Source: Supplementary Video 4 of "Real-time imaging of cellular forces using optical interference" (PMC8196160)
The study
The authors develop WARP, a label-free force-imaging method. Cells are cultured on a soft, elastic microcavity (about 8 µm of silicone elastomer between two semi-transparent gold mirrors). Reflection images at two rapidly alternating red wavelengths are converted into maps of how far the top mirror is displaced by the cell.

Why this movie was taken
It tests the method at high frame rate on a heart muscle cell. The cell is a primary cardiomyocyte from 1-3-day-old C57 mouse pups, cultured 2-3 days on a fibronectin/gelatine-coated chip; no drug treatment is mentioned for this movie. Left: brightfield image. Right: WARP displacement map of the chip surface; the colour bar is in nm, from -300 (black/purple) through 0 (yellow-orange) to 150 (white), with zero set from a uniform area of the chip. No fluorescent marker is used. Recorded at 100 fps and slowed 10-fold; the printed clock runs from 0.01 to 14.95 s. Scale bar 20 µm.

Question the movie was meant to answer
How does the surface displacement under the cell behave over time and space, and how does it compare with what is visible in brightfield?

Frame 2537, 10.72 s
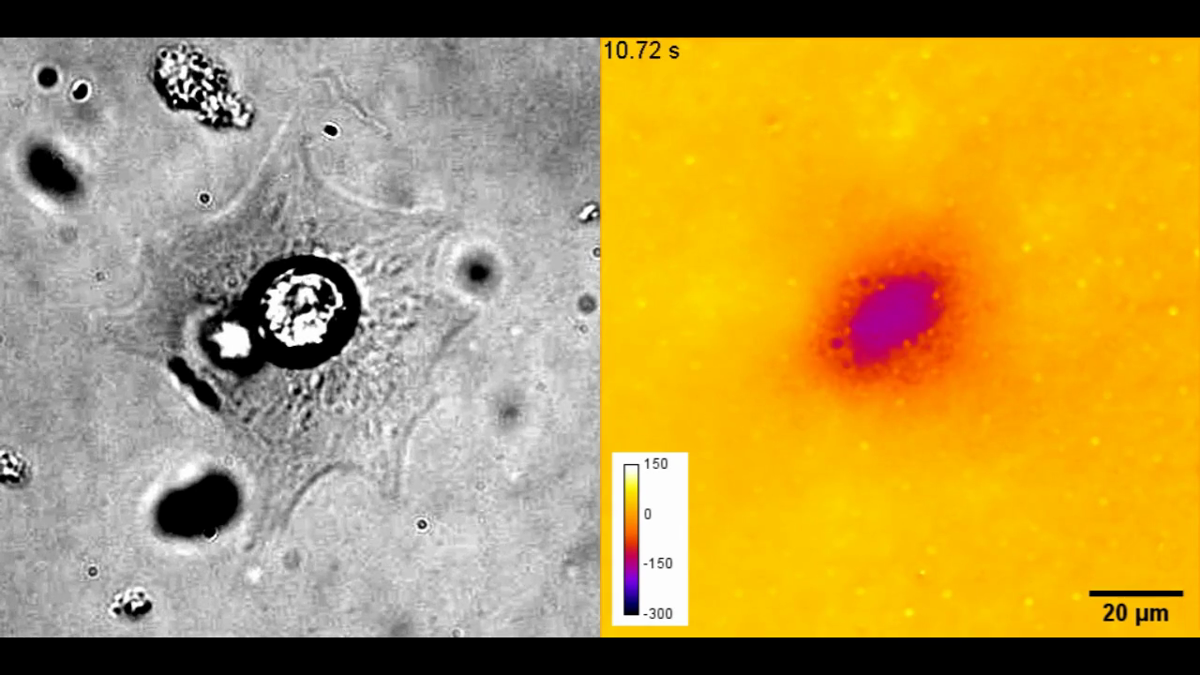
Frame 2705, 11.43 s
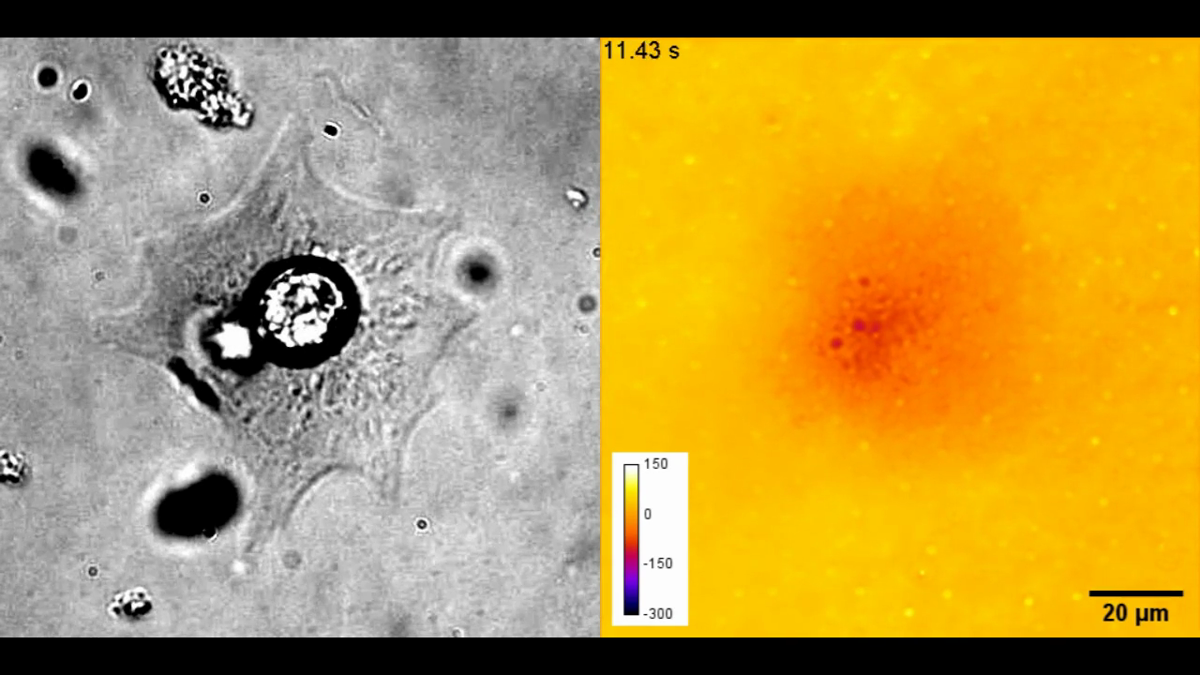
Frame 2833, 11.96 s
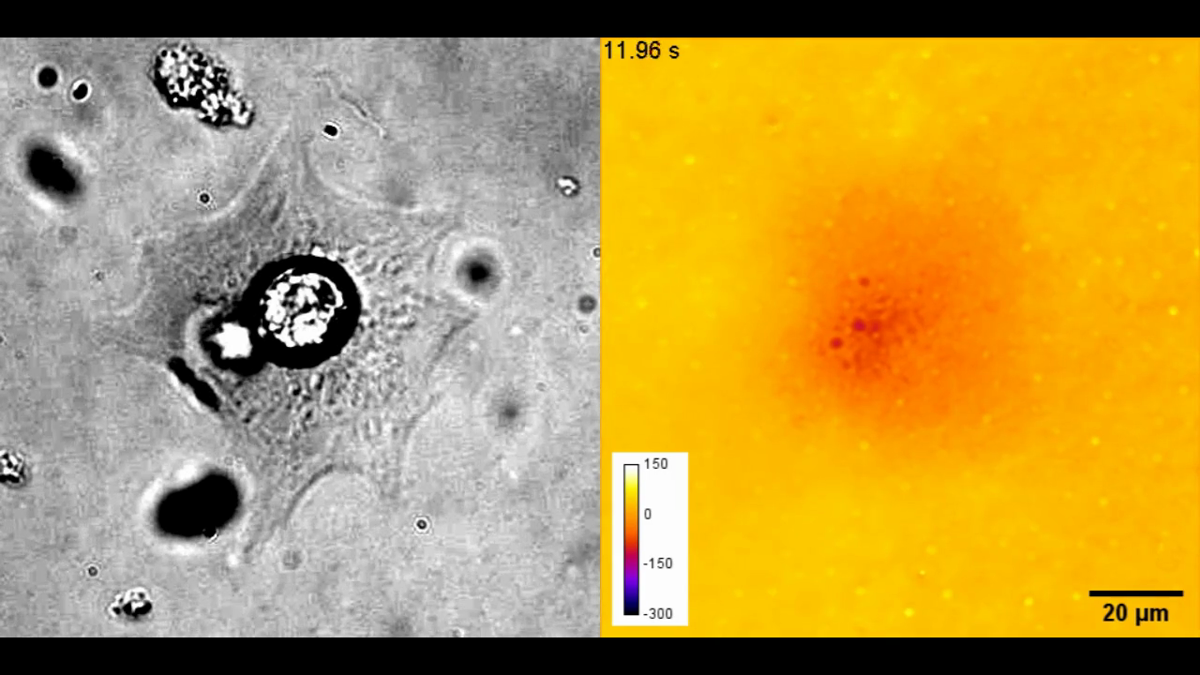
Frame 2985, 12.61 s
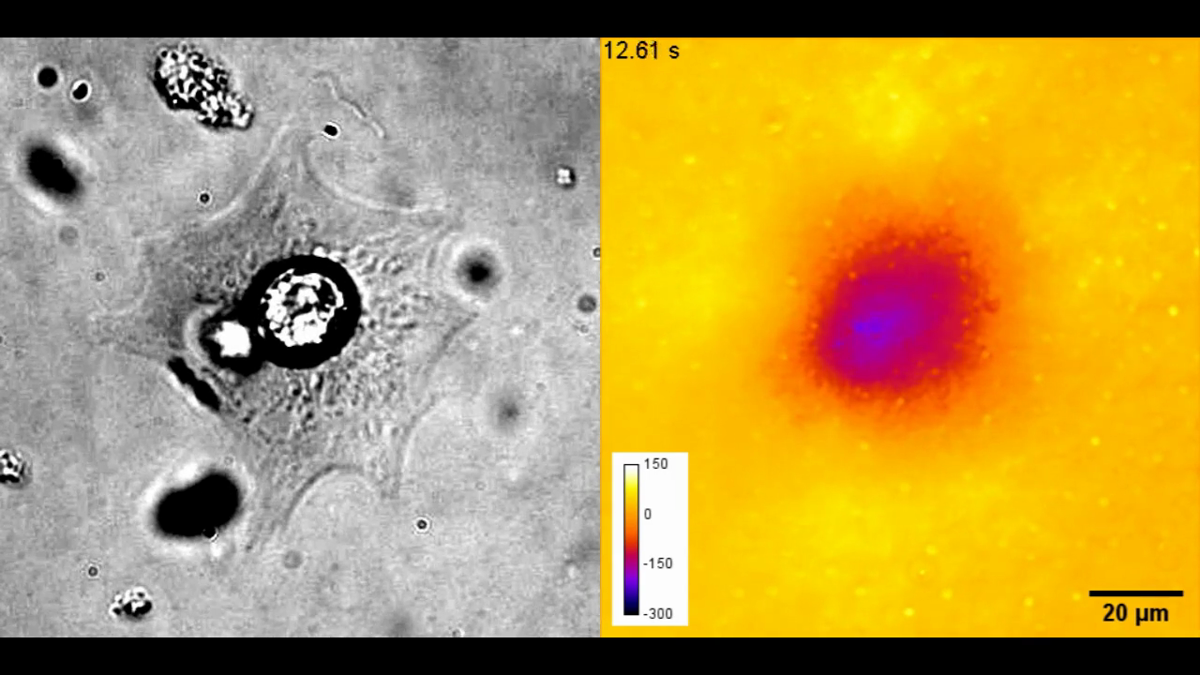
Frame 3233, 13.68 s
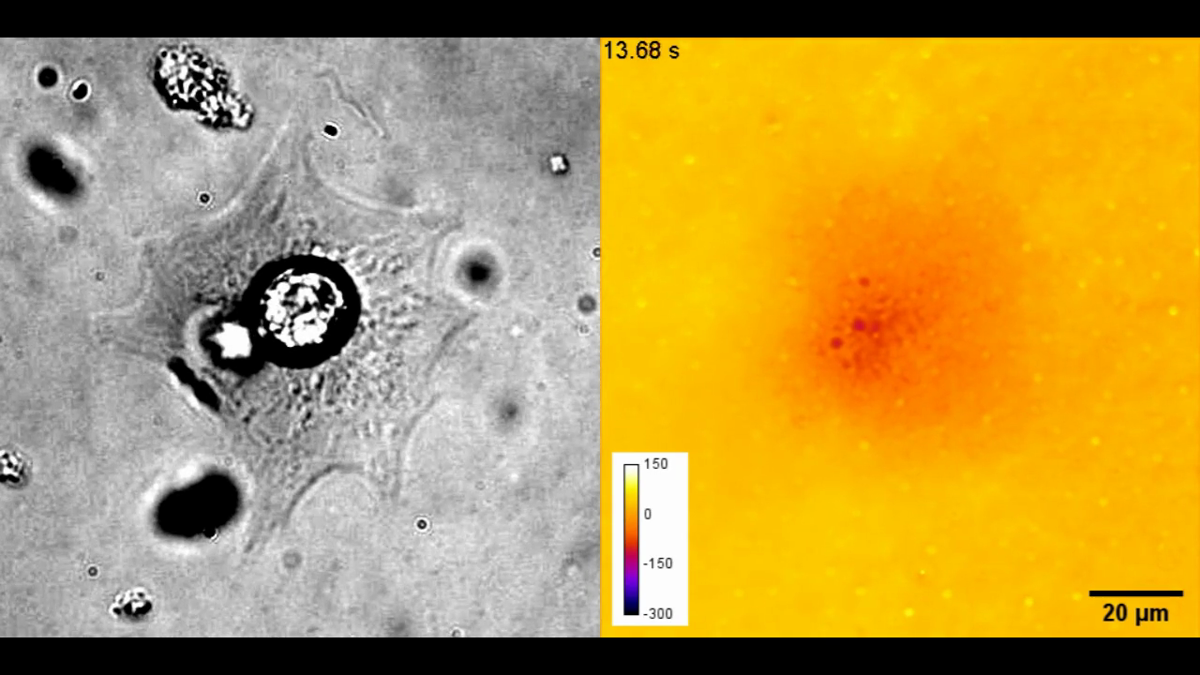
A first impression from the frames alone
The surface takes a different spatial path during loading and unloading, and the dip's rim moves twice per beat. Seen: while the cell loads, the dip is compact and steep (10.72 and 12.40 s). At a similar central depth of about -170 nm during release (12.61 and 14.34 s) it is much wider. In the kymograph, the ends of each dark spindle bend toward later time. The outer dip is lighter at onset and darkens only as the centre recovers, in essentially all ten beats. A single fixed load pattern scaled up and down would not do this. Inference: central and peripheral myofibrils may relax at different times, or the corners release before the body stops pressing, or the elastomer and mirror relax viscously. The upstroke frames may also be distorted by motion between the two wavelength exposures, so the release half is the safer evidence. The notes mention the widening in single beats but not as a repeated loading-unloading loop.

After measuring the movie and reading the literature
Force-map dip widens as each heartbeat fades
In all ten beats of this heart cell, and under three other cells, the dent in the soft chip starts narrow and fades wide; in the first cell the ring around it also rises and then sinks. Whether the chip's slow relaxation or the cell itself causes this is untested, with the chip somewhat more likely.

The deciding test, an empty chip driven at heartbeat speed, is not available, so the cause below is inferred; the shape change itself is measured.

A neonatal heart cell pulls on its corners and presses a dip into the chip under its body. The reader noticed that the dip is narrow while the cell loads and wide while it lets go. This holds in ten of ten beats once the dip has deepened by 60 nm or more. At 200 nm the half-depth radius is 14.6 µm going down and 17.0 µm coming back. At 30 nm the contour measure does not show it (0 of 10), where the resting dip dominates. A belt around the dip rises 26-37 nm within 0.06 s, then sinks 16-19 nm at 0.21-0.25 s, in ten of ten beats, against pixel noise below 1 nm. Motion between exposures is unlikely to explain it: they are ~5 ms apart and averaged in Methods, and the widening continues during the slow release. That could not be tested on raw frames.

In Video 6, three of three cells give wider dips on release in every scored beat. The two-way rim was not counted there. Video 5 is filtered and cannot be used.

What causes it? The reader offered cell, corner or chip relaxation. I lean to the chip, at about even odds. Timing gets later with distance across the raised halo, coarse features lag finer ones over most of the signal power, and one load with scale-dependent relaxation leaves 2.2% of the variance against 7.3% without it.

Several results speak against certainty. A simulated dip widened by the cell passes my main test nearly as well, and my simulated chip gives too weak an effect (1.3% against 5.3%). Two free patterns fit better than the chip model. Video 6 does not show the same scale dependence. Brightfield shows part of the cell interior reversing direction during release, in both halves of the beats, and some inward pull remaining when the rim sinks. That fits uneven relaxation inside the cell, or a cell riding on a lagging chip.

The paper prints the change without comment in Fig. 4b and otherwise reports indented volume. I found no mention of hysteresis or viscoelasticity in its text, supplement or reviews; supplementary images were not viewable. Substrate dissipation misleading force readings from beating heart cells is known (PMC13335583). What is left is a caution for these four cells: the dip's changing shape should not be read as instantaneous cell force until the chip's own response is measured.

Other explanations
Non-uniform relaxation within the cell (body and periphery out of step, or corners releasing first): about 35% as main cause; a mixture is plausible. For: brightfield has a second motion mode (78.7% and 11.4%); the east inner region goes from about -60 nm inward to about +105 nm outward during release, in both odd and even beats; a cell-widened dip passes the ring test. Against: the cell rides on the chip, so brightfield is not free of chip lag; simulated delayed quadrants and separate dip/corner time courses fit less well (ring/global 0.63 and 0.47); the late belt surrounds most of the dip.
Two-wavelength motion artefact: about 5%. Frames are ~5 ms apart, and Methods compare LED 1 with the mean of neighbouring LED 2 frames; widening continues through slow release and the difference remains near the turning point. It was not tested directly, because raw interference frames are not in the movie.
Display or zero effects: about 3%. Far-field shift is about 6 nm or less, below the 16-37 nm rim signals; no blended frames seen in the beat inspected.
Nonlinear elasticity or changing adhesion: about 7%. A purely elastic nonlinear chip under one scaled load has no loop (reasoning).

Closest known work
Nearest opened: PMC13335583 (passages only), viscoelastic traction force microscopy applied to beating cardiomyocytes; says elastic analysis can misread forces when loading rate and substrate relaxation overlap. Same: substrate dissipation as a confound in beating cells. Left as new: the vertical dip that narrows and widens along different paths, with a two-way rim, on an interference chip; I saw neither in the passages read.
PMC12643016 (opened): newer ERISM microcavity; no match for viscoelastic, viscous, hysteresis, relaxation or cardiomyocyte.
PMC13574337 (abstract only): heterogeneous sarcomere motion in cardiomyocytes; relevant to the cellular rival, different readout.
PMC6895104 (abstract only): synchronicity and strain in beating cardiomyocyte tissue; different readout.
Seven searches found no report of this loop; the search covers only titles and abstracts of open papers.

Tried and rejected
Chip model with unconstrained load: residual 1.85%, but an unphysical oscillating load in the clipped interval; refitted with a non-negative load. Wavelength-group test as a decider: rejected after simulation. Common relaxation-versus-wavelength curve for Videos 4 and 6: not found, so no material constant is claimed. Brightfield as a clean test of cell versus chip: rejected, because it shares the substrate and flow near the round refractile body is unreliable; outermost ring (r 40-49 µm) motion is about 10 nm, the size of the far control drift. Half-depth radius below 80 nm: no loading samples.

